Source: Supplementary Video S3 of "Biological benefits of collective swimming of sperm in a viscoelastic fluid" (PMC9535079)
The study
The authors put thawed bull (Bos taurus) sperm in a microfluidic channel (2.47 mm wide, 120 µm deep) filled with 0.7% long-chain polyacrylamide in TALP medium, which mimics the viscoelasticity of estrous cow cervical mucus. A syringe pump drives the fluid, and they compare how individual and clustered sperm swim at different flow rates.

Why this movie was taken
It is one of three example movies of sperm behaviour at 5 µl/min (about 13.5 1/s shear rate), the highest flow rate used; the supplement prints the rate as "5 µm/min". Single phase-contrast view, 20x objective, focused on the lower channel surface, 38.5 °C; no fluorescent markers. Recorded at 6.67 frames per second (about 0.15 s apart) and remade at 7; 45 frames, about 6.6 s if none were dropped. No scale bar, clock or flow arrow is visible in the frames shown, so flow direction is not certain.

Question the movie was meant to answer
How do sperm orient and move over time under this flow?

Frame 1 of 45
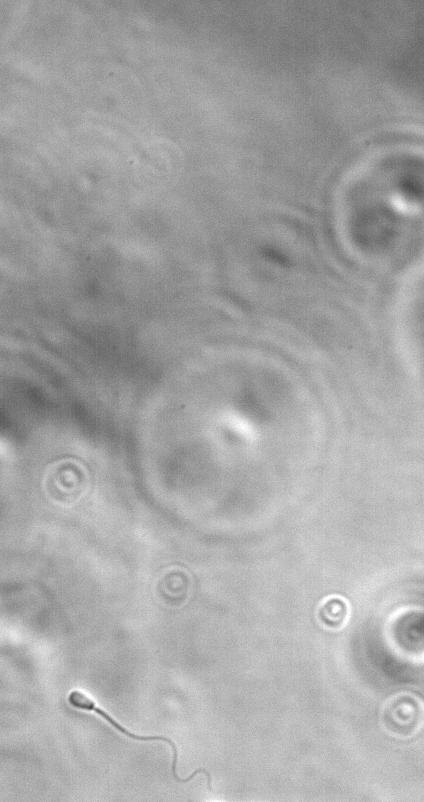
A single bull sperm lies near the lower channel wall, its flagellum bent as if caught mid-beat, though one frame cannot prove that it is swimming. Its flattened head carries the packed DNA; behind it, the mitochondria-wrapped midpiece leads into the long principal piece. Dynein motors slide the axoneme's microtubules, using ATP, and this sliding becomes bends that normally travel toward the tip and push the cell headfirst.

Here the tail stays nearly straight behind the head and curves strongly only in its distal half. Sperm in viscous or mucus-like media often beat this way, with the stiffer proximal tail resisting bending and the thinner end flexing most, so the polymer probably contributes to this shape.

The experiment asks what flow adds. Fluid moves slowest at the wall, so shear pulls harder on the part of a sperm farther from the surface. In other studies, this swings the tail downstream and leaves the head facing upstream, a response called rheotaxis that may help guide sperm through the female tract.

This sperm's head and tail lie along an oblique axis, but without a known flow direction I cannot yet call it upstream-facing. The blurred ringed objects lie out of focus and cannot be identified as sperm.

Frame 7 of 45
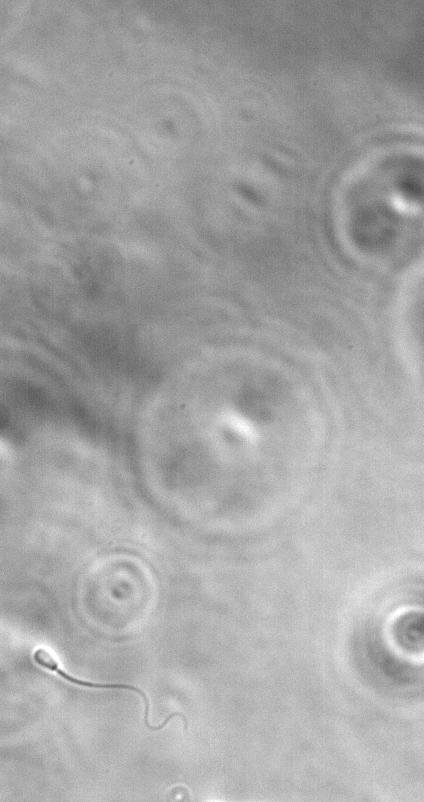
The sperm is swimming, and it is making headway against the flow. Small out-of-focus bodies sweep past in the head-to-tail direction, each covering five or six head lengths between neighbouring frames, so they reveal the flow direction that was missing earlier: the head faces obliquely upstream and the tail trails downstream, as rheotaxis predicts. The alignment was already present, so its origin was not seen.

The cell advances about two head lengths in 0.9 s, probably near 20 µm/s if its head is the usual 9 µm. It can gain ground probably because the fluid beside the wall is much slower than the fluid carrying those bodies. Its course turns from mostly upstream to more across the stream, as the head swings back and forth.

The flagellum changes shape in every frame, with gentle bends near the head and tighter ones distally, which fits active dynein-driven beating. Sampling at 6.67 frames per second is probably too slow to give the beat frequency.

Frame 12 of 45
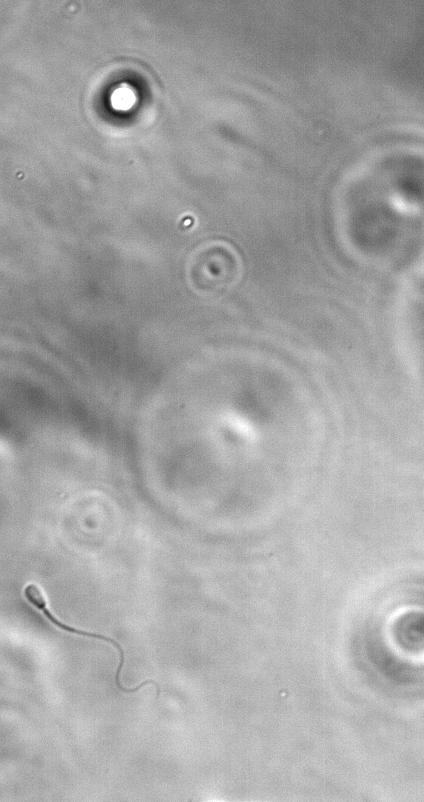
The sperm now swims mostly across the flow, and its upstream progress almost stops. It advances about two and a half head lengths in 0.75 s, roughly 30 µm/s if the head is 9 µm. Nearly all of that is cross-stream, because the drifting bodies show that flow cannot oppose this component. The cell still points obliquely upstream, so the current probably cancels most of its upstream thrust: at 13.5 1/s, fluid only 2 µm above the wall moves near 27 µm/s. Sharper bodies drift at about 60% of the speed of some blurred, ringed ones, consistent with shear near the wall.

The whole cell, not just its oscillating head, has turned 10-15° further across the stream. An asymmetric or chiral beat could turn it against the shear's aligning pull, but this view cannot show which.

A blurred, elongated body travels the same way at similar speed, slightly upstream, so it is probably a second sperm at another depth.

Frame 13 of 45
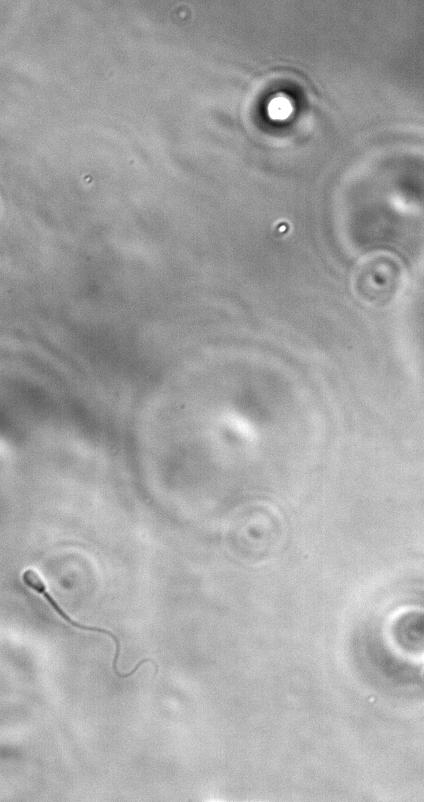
The sperm keeps swimming across the flow while the current holds its upstream gain near zero. In about 0.15 s its head moves a little over half a head length, about 33 µm/s if the head is 9 µm, almost entirely cross-stream. This matches the previous pace, so thrust and drift remain nearly balanced.

The head swings roughly 7° toward upstream, but the overall head-to-tail axis shifts by only a few degrees, and the other way. The proximal tail straightens and steepens as the head tilts back, which is probably side-to-side yaw, the head's counter-movement to flagellar bending, rather than a new turn. The distal flagellum keeps its tight S-shaped bend. One frame interval cannot tell whether that is the same bend or a later, similar phase of the beat.

Drifting bodies move at clearly different speeds, the slowest at about 40% of the fastest, which further supports shear with height. The faint elongated body again shifts across and slightly upstream, modestly supporting a second, out-of-focus sperm.

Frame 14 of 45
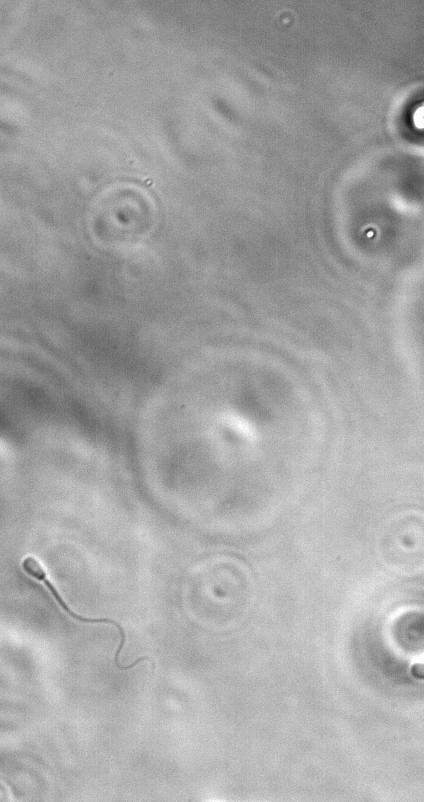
The sperm still swims almost straight across the stream, with no clear upstream gain, so its upstream thrust and the current remain roughly balanced for another 0.15 s. The head advances about half its length, near 30 µm/s if it is 9 µm long, while the drifting bodies move several head lengths downstream. The head still points obliquely upstream, and its angle changes too little to count as a turn.

The tail keeps its straight proximal part and distal S-shape, with the bends only slightly closer to the tip. That could be slow wave travel, or a faster beat sampled at nearly the same phase.

The faint elongated body also shifts across the stream without being swept downstream, strengthening the case for a second swimming sperm. A dark body about as wide as the sperm's head now shows at the field's downstream edge, with no matching drifting body upstream of it. It may be another sperm entering against the flow, but no tail is visible yet.

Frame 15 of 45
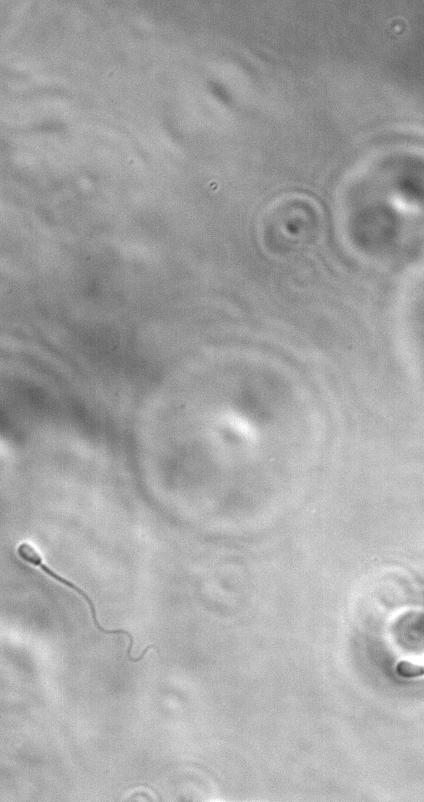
A second sperm is entering the field from downstream, now recognisable by its smooth, flattened head, which confirms the earlier suspicion. It moves about half a head length upstream in 0.15 s, near 30 µm/s if the head is 9 µm, while small bodies drift several head lengths the other way. Only its own thrust can explain that, although its tail is still out of view. Its head points almost straight upstream, so it spends its thrust directly against the current.

The first sperm keeps a similar pace but moves mostly across the stream, with only a slight upstream gain that head swing could partly explain. The two cells show that the same bulk flow does not impose one heading; height above the wall or beat asymmetry may explain the difference.

The first sperm's flagellum has reversed its curvature behind the straight proximal part and now carries more bends toward the tip. That argues against a slowly advancing, unchanged S-bend and fits a beat sampled at another phase.

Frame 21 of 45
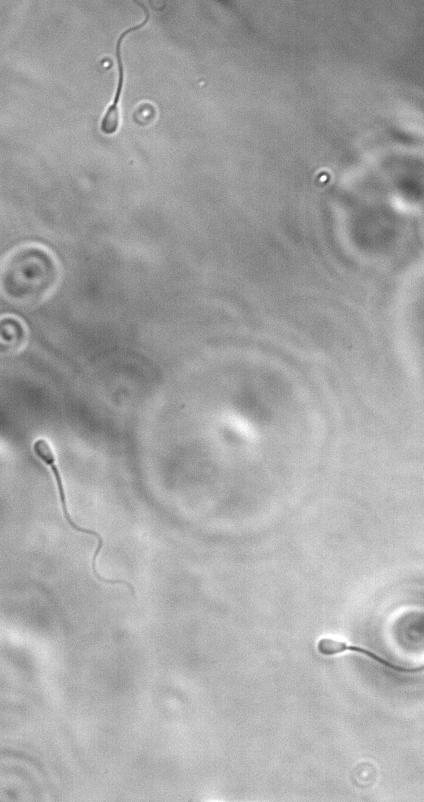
The first sperm has turned farther across the stream, losing upstream thrust and beginning to slip downstream. Its head advances nearly four head lengths cross-stream in 0.9 s, roughly 38 µm/s if 9 µm long. It first holds its place against the current, then drifts back about half a head length as its head-to-tail axis turns some 20-30°. During the turn, the main bend behind its neck switches sides and stays switched in successive frames, so an asymmetric beat may steer it, though slow sampling could mimic that.

The second sperm keeps its head nearly upstream and gains about three head lengths against the flow; its beating tail now trails into view. A third has entered from the stream's other side, crossing toward the first at about 60 µm/s. Although tilted slightly upstream, it is carried downstream.

Out of focus, the first blurred body keeps crossing without being swept away, while another is carried downstream near 110 µm/s and also crosses. Fluid in mid-channel would sweep both along much faster, so they are probably sperm near the opposite wall, where flow is slow again.

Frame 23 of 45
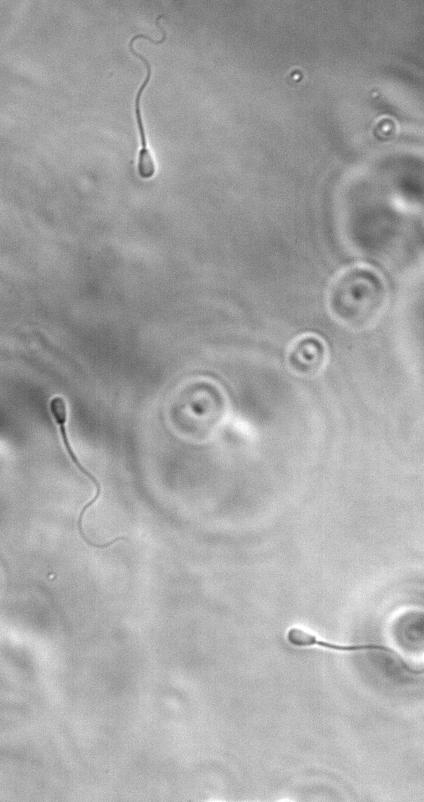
All three sperm are still swimming hard, and their headings largely decide whether the current carries them back. The third sperm has rotated from its slight upstream tilt to lie almost straight across the stream. With little thrust left to oppose the flow, it slips downstream about 1.4 head lengths in 0.3 s while crossing about 1.7. The first sperm keeps some upstream tilt and slips only about half a head length while crossing about 1.6; some of that slip is head swing. The second still faces upstream and gains about one head length, roughly 30 µm/s.

The third cell's turn runs against shear's expected pull on the tail, so an asymmetric beat probably contributes. A blurred drifting body overlaps the first sperm's head, but continues as fast as before, so it probably passes above without contact.

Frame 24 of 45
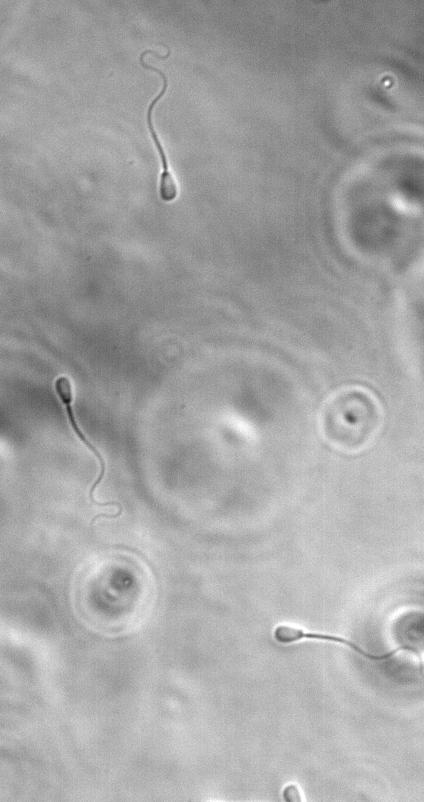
A fourth sperm is entering from the same side of the stream as the first and, like it, is heading mainly across the current. Only its smooth, flattened head shows. A faint halo at almost the same streamwise position one frame earlier suggests that it swam in rather than drifted in.

The third sperm now points slightly downstream and slips about three-quarters of a head length, as much as it crosses; with its upstream tilt gone, thrust may now add to drift. The first keeps some upstream tilt and slips only about a fifth of a head length while crossing 0.7, near 43 µm/s if its head is 9 µm. The second still gains half a head length upstream.

The first sperm's bend behind the neck keeps its side while its broad distal curve becomes a tight hairpin. The tail's thinner end probably bends most easily against the polymer. The persistent proximal bend mildly supports asymmetric beating, although slow sampling could also mimic it.

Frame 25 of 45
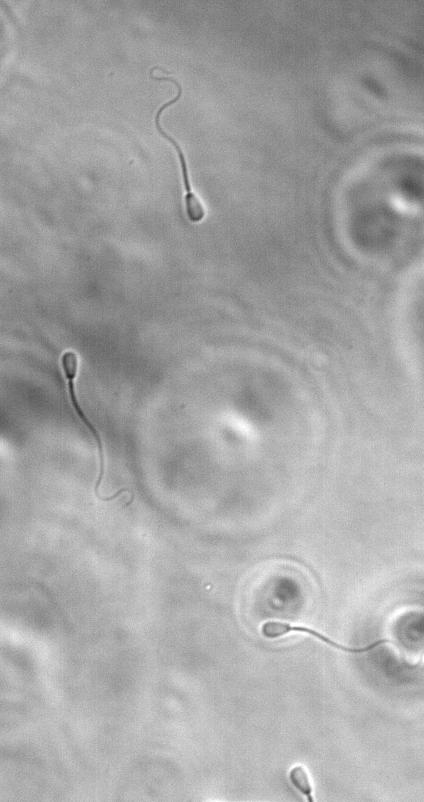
The third sperm keeps turning downstream, so its thrust now probably adds to the current instead of opposing it. Its head-to-tail axis rotates about 10° further, leaving the tail trailing on the upstream side, and the cell slips about 0.9 head lengths while crossing 0.7. This is the reverse of rheotactic alignment. It continues a turn under way for several frames, so it is more than head swing.

The fourth sperm is confirmed as swimming: its neck and proximal tail follow the head into view. It crosses about 0.6 head lengths and slips about 0.3 despite an upstream tilt, so tilt alone does not hold a cell in place. The first behaves similarly; its head swings toward straight across, but its body axis barely turns. Its proximal bend keeps its side while the distal hairpin opens into a hook, again compatible with asymmetric beating.

The second sperm still gains about 0.4 head lengths upstream. A body, probably drifting some six head lengths per frame, now overlaps its surroundings without visibly deflecting it, so they are probably at different heights.

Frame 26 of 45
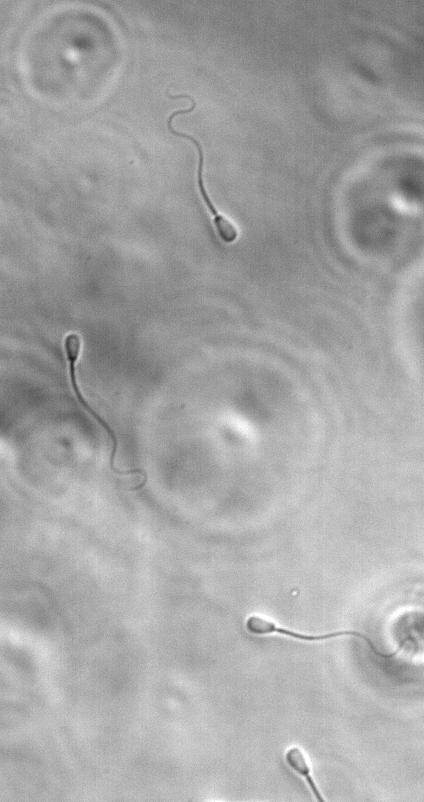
The third sperm keeps turning with the current, and its downstream slip (about 1.1 head lengths) now clearly exceeds its crossing (about 0.75). Its axis swings roughly another 10°, continuing the turn of earlier frames. The combined motion would be near 75-80 µm/s for a 9 µm head, probably swimming plus drift.

The first and fourth sperm each cross about 0.6 head lengths with almost no net slip, so their upstream tilt roughly balances the flow for now. Their earlier slips were therefore not steady drift; head swing or changing thrust within the beat may explain the variation.

The second sperm gains about half a head length upstream while the bend behind its neck switches sides and its head swings oppositely, as expected from yaw against an active beat. The first sperm's proximal bend keeps its side while its distal hook folds back into a hairpin. That contrast is compatible with asymmetric beating in the first cell, but the cells may simply beat at different frequencies, so slow sampling remains a possible explanation.

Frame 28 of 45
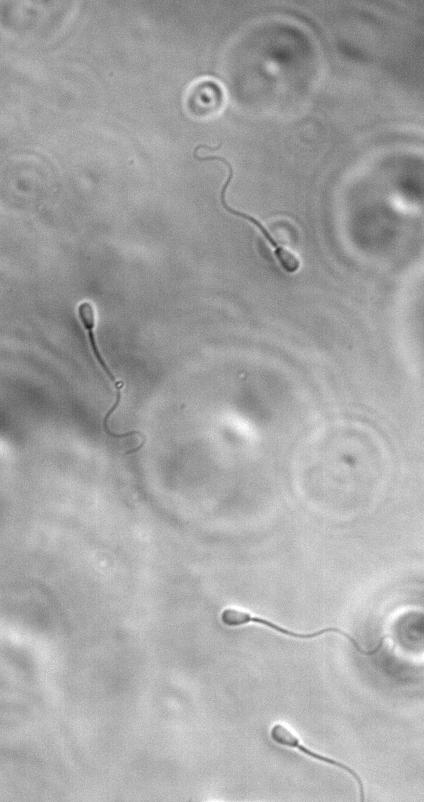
Two of the sperm are taking opposite headings, and their drift follows. The fourth has swung its head and proximal tail 20-25° toward upstream over two successive steps, and it now gains about half a head length against the flow while crossing roughly 0.9. This fits the start of rheotactic alignment, but its distal tail is out of view, so a slow head swing remains possible.

The third keeps rotating downstream. It slips about 2.2 head lengths and crosses only 1.1 in 0.3 s, near 75 µm/s for a 9 µm head, probably thrust plus current. Its bends keep the same order and sides, compatible with steering by an asymmetric beat, though slow sampling could mimic this.

The second still gains nearly one head length upstream. The first crosses about 1.2; its head slips half a length but its distal tail hardly does, suggesting mainly head swing. The small ring on its tail is probably a passing particle, not a cytoplasmic droplet: a similar one lay upstream one frame earlier.

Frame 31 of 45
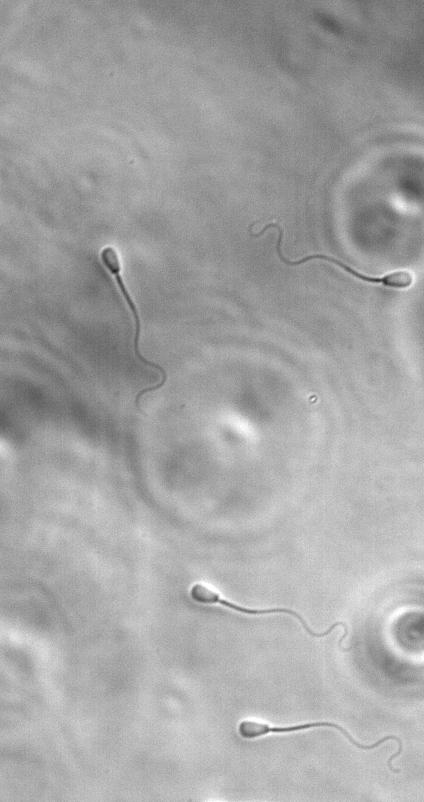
The fourth sperm swings round to face almost straight upstream, its tail trailing downstream, and it gains about 1.2 head lengths while its crossing fades to almost nothing. With most of its tail now visible, this is a turn of the whole cell, about 10° per frame, not just head swing. It passes smoothly into the upstream heading and shows no sign yet of stopping there, so stable rheotactic alignment is not established.

The third ends up facing nearly straight downstream. It slips just over four head lengths in 0.45 s, near 85 µm/s for a 9 µm head, as its crossing dies away. The second gains about 1.2 lengths upstream, near 25 µm/s. If both swim equally well at similar height, thrust is roughly 55 µm/s and drift 30, fitting cells within a few micrometres of the wall.

The first crosses about two lengths and slips 0.9. The bend behind its neck deepens and then nearly straightens, so this tail shape is not fixed, and one held bend is unlikely to be steering it. The small ring leaves its tail at more than two head lengths per frame, confirming a drifting particle.

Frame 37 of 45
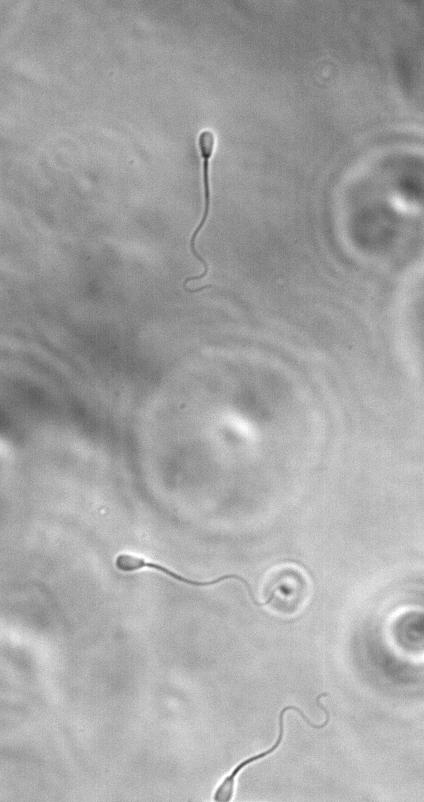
The fourth sperm turns through upstream and out the other side, so its rheotactic alignment is only a passage. Its whole axis swings some 45° back toward the edge where it entered; its upstream gain fades to nothing as it crosses about two head lengths and reaches that edge. Its tail keeps a similar bend order through much of the turn, which fits asymmetric steering, though slow sampling could mimic it. In other work, bull sperm that do not roll in polyacrylamide beat asymmetrically, swim in circles and respond less to flow (PMC8387022).

The first loses its upstream tilt and lies almost straight across, slipping about 3.7 head lengths while crossing 4.5. With little thrust along the stream, that slip mainly measures drift: about 37 µm/s for a 9 µm head, a little above the 30 inferred from the other two.

The second holds near-upstream and gains 2.8 lengths, near 28 µm/s, its neck bend alternating sides. A blurred body passes it without visible deflection. The third leaves downstream, headfirst. At this flow, shear evidently biases heading too weakly to override each cell's own turning.

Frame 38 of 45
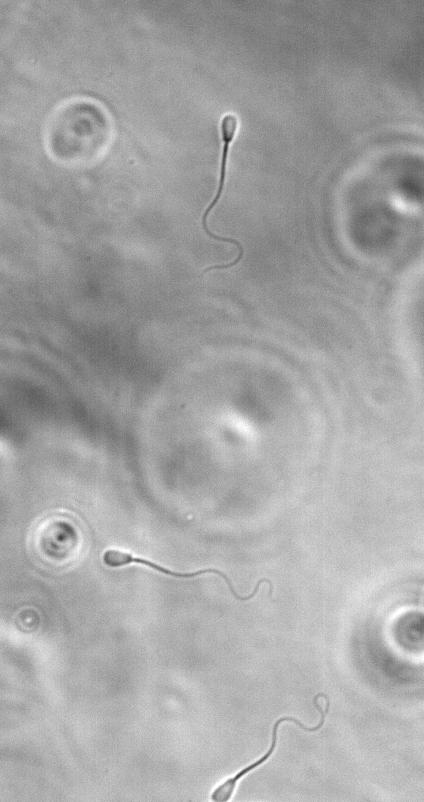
The first sperm is tipping past straight-across and now points slightly downstream, so it is losing the last of its defence against the current. Its head slips about 0.85 of its length while crossing about 0.6. Both its head and its overall axis tilt roughly 8° downstream. Its head moves downstream farther than the tail bend behind it, so rotation adds to the drift. The third sperm's downstream turn began this way, but one step could still be head swing. The tail's bends keep their sides while the tight distal hook opens into a broader wave, as an active beat sampled at another phase would produce.

The second sperm still gains about half a head length upstream. The fourth's head, now at the field's edge, moves only about a tenth of its length although it points obliquely upstream and its tail keeps beating. Flow can cancel upstream thrust but not its cross-stream part, so its head may be briefly held at the wall. Its tail tip curls into a near-loop, probably a tight bend of the flexible end, though out-of-plane bending could look similar.

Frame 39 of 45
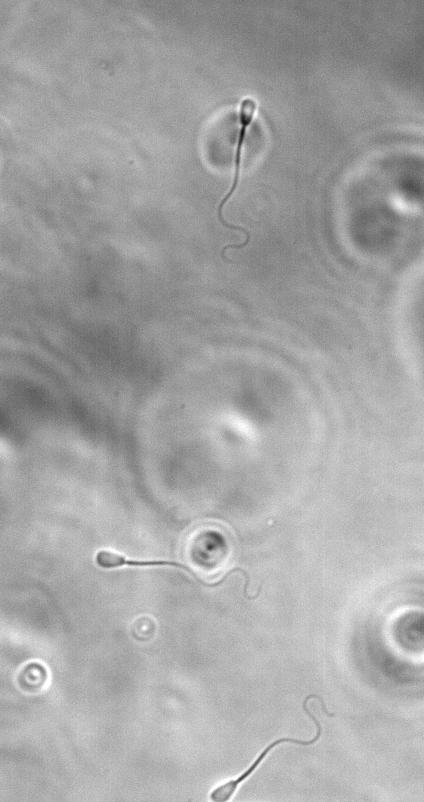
The first sperm is now being carried downstream as a whole. It slips about 0.7 head lengths while crossing about 0.6, and its main tail bend moves almost as far downstream as its head. This interval is therefore mostly drift, near 40 µm/s for a 9 µm head, with some downstream thrust perhaps added. Its head tilts perhaps another 5° downstream, so the turn seems to continue, slowly.

The second still faces upstream but gains only about a quarter of a head length. Its proximal tail straightens while its distal bends rearrange, so changing thrust within the beat could explain the smaller gain. A ringed body sweeps from ahead of its head to over its tail, nearly six head lengths, without visibly deflecting it. That speed, about 350 µm/s, suggests a height of some tens of micrometres, well above the cell.

The fourth barely advances, although its head swings toward upstream; its overall axis hardly changes, suggesting yaw. Its distal near-loop opens into hooked waves, as continued beating would produce.

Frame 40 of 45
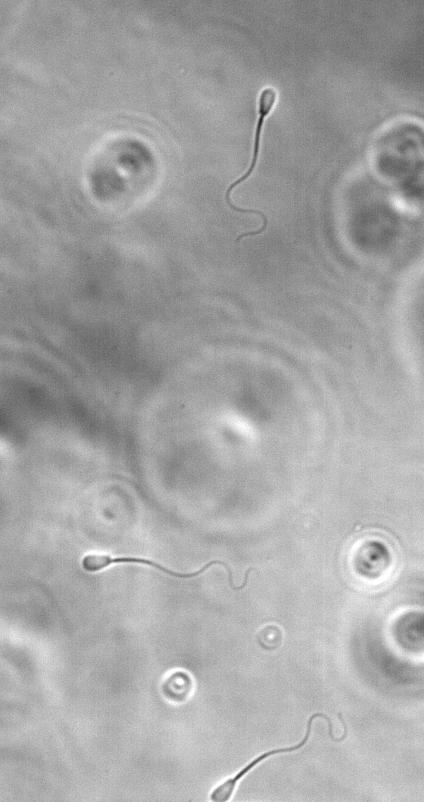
The first sperm is still losing ground, slipping about 0.7 head lengths while crossing only 0.4. Its slip is near 44 µm/s for a 9 µm head, a little above the drift of about 37 when it lay straight across, so its slight downstream tilt probably now adds some thrust. The head tilts roughly 5° further downstream and the whole axis a little less, continuing the slow turn. Its tail bends keep their order as the terminal hook straightens. The body that overlapped its head has swept clear without visibly deflecting it.

The second regains its pace, gaining half a head length upstream, so the earlier small gain was a brief fluctuation. Its head swings to the other side as the bend behind the neck reappears, fitting beat-driven yaw.

The fourth's head again stays almost fixed while its tail rearranges. Neither its upstream nor its cross-stream thrust moves it, which adds to the case that the head is held at the wall.

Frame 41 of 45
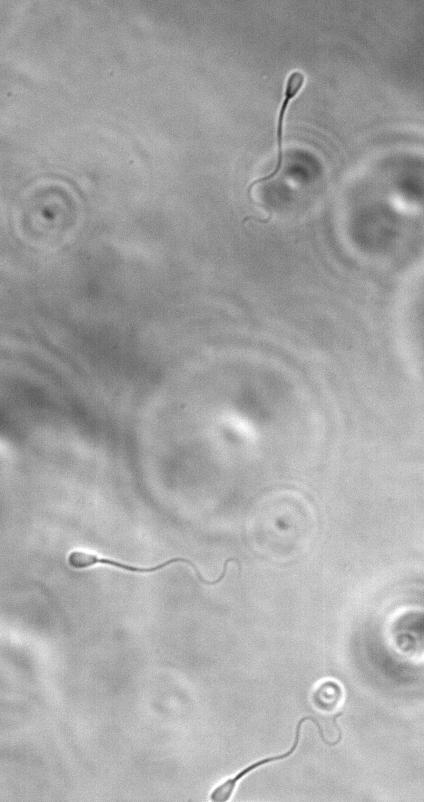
The first sperm is now giving way to the current, and its thrust probably adds to the drift. Its head slips about one length while crossing 0.6, near 60 µm/s downstream for a 9 µm head, faster than before. The main tail bend slips about 0.8 but the tip only 0.3, so part of the head's gain is rotation: the head tilts several degrees further downstream and the whole axis a little, continuing the earlier turn. A blurred body now overlaps the tail after drifting over six head lengths, with no obvious deflection, so it probably passes well above.

The second sperm gains another half length upstream. Its bends keep their order but sit closer to the head; since flagellar waves normally run toward the tip, this is probably a fast beat undersampled at 6.67 frames per second.

The fourth's head again stays put while its tail keeps changing shape. Another stalled interval strengthens the idea that the head is held at the wall, though no attachment is visible.

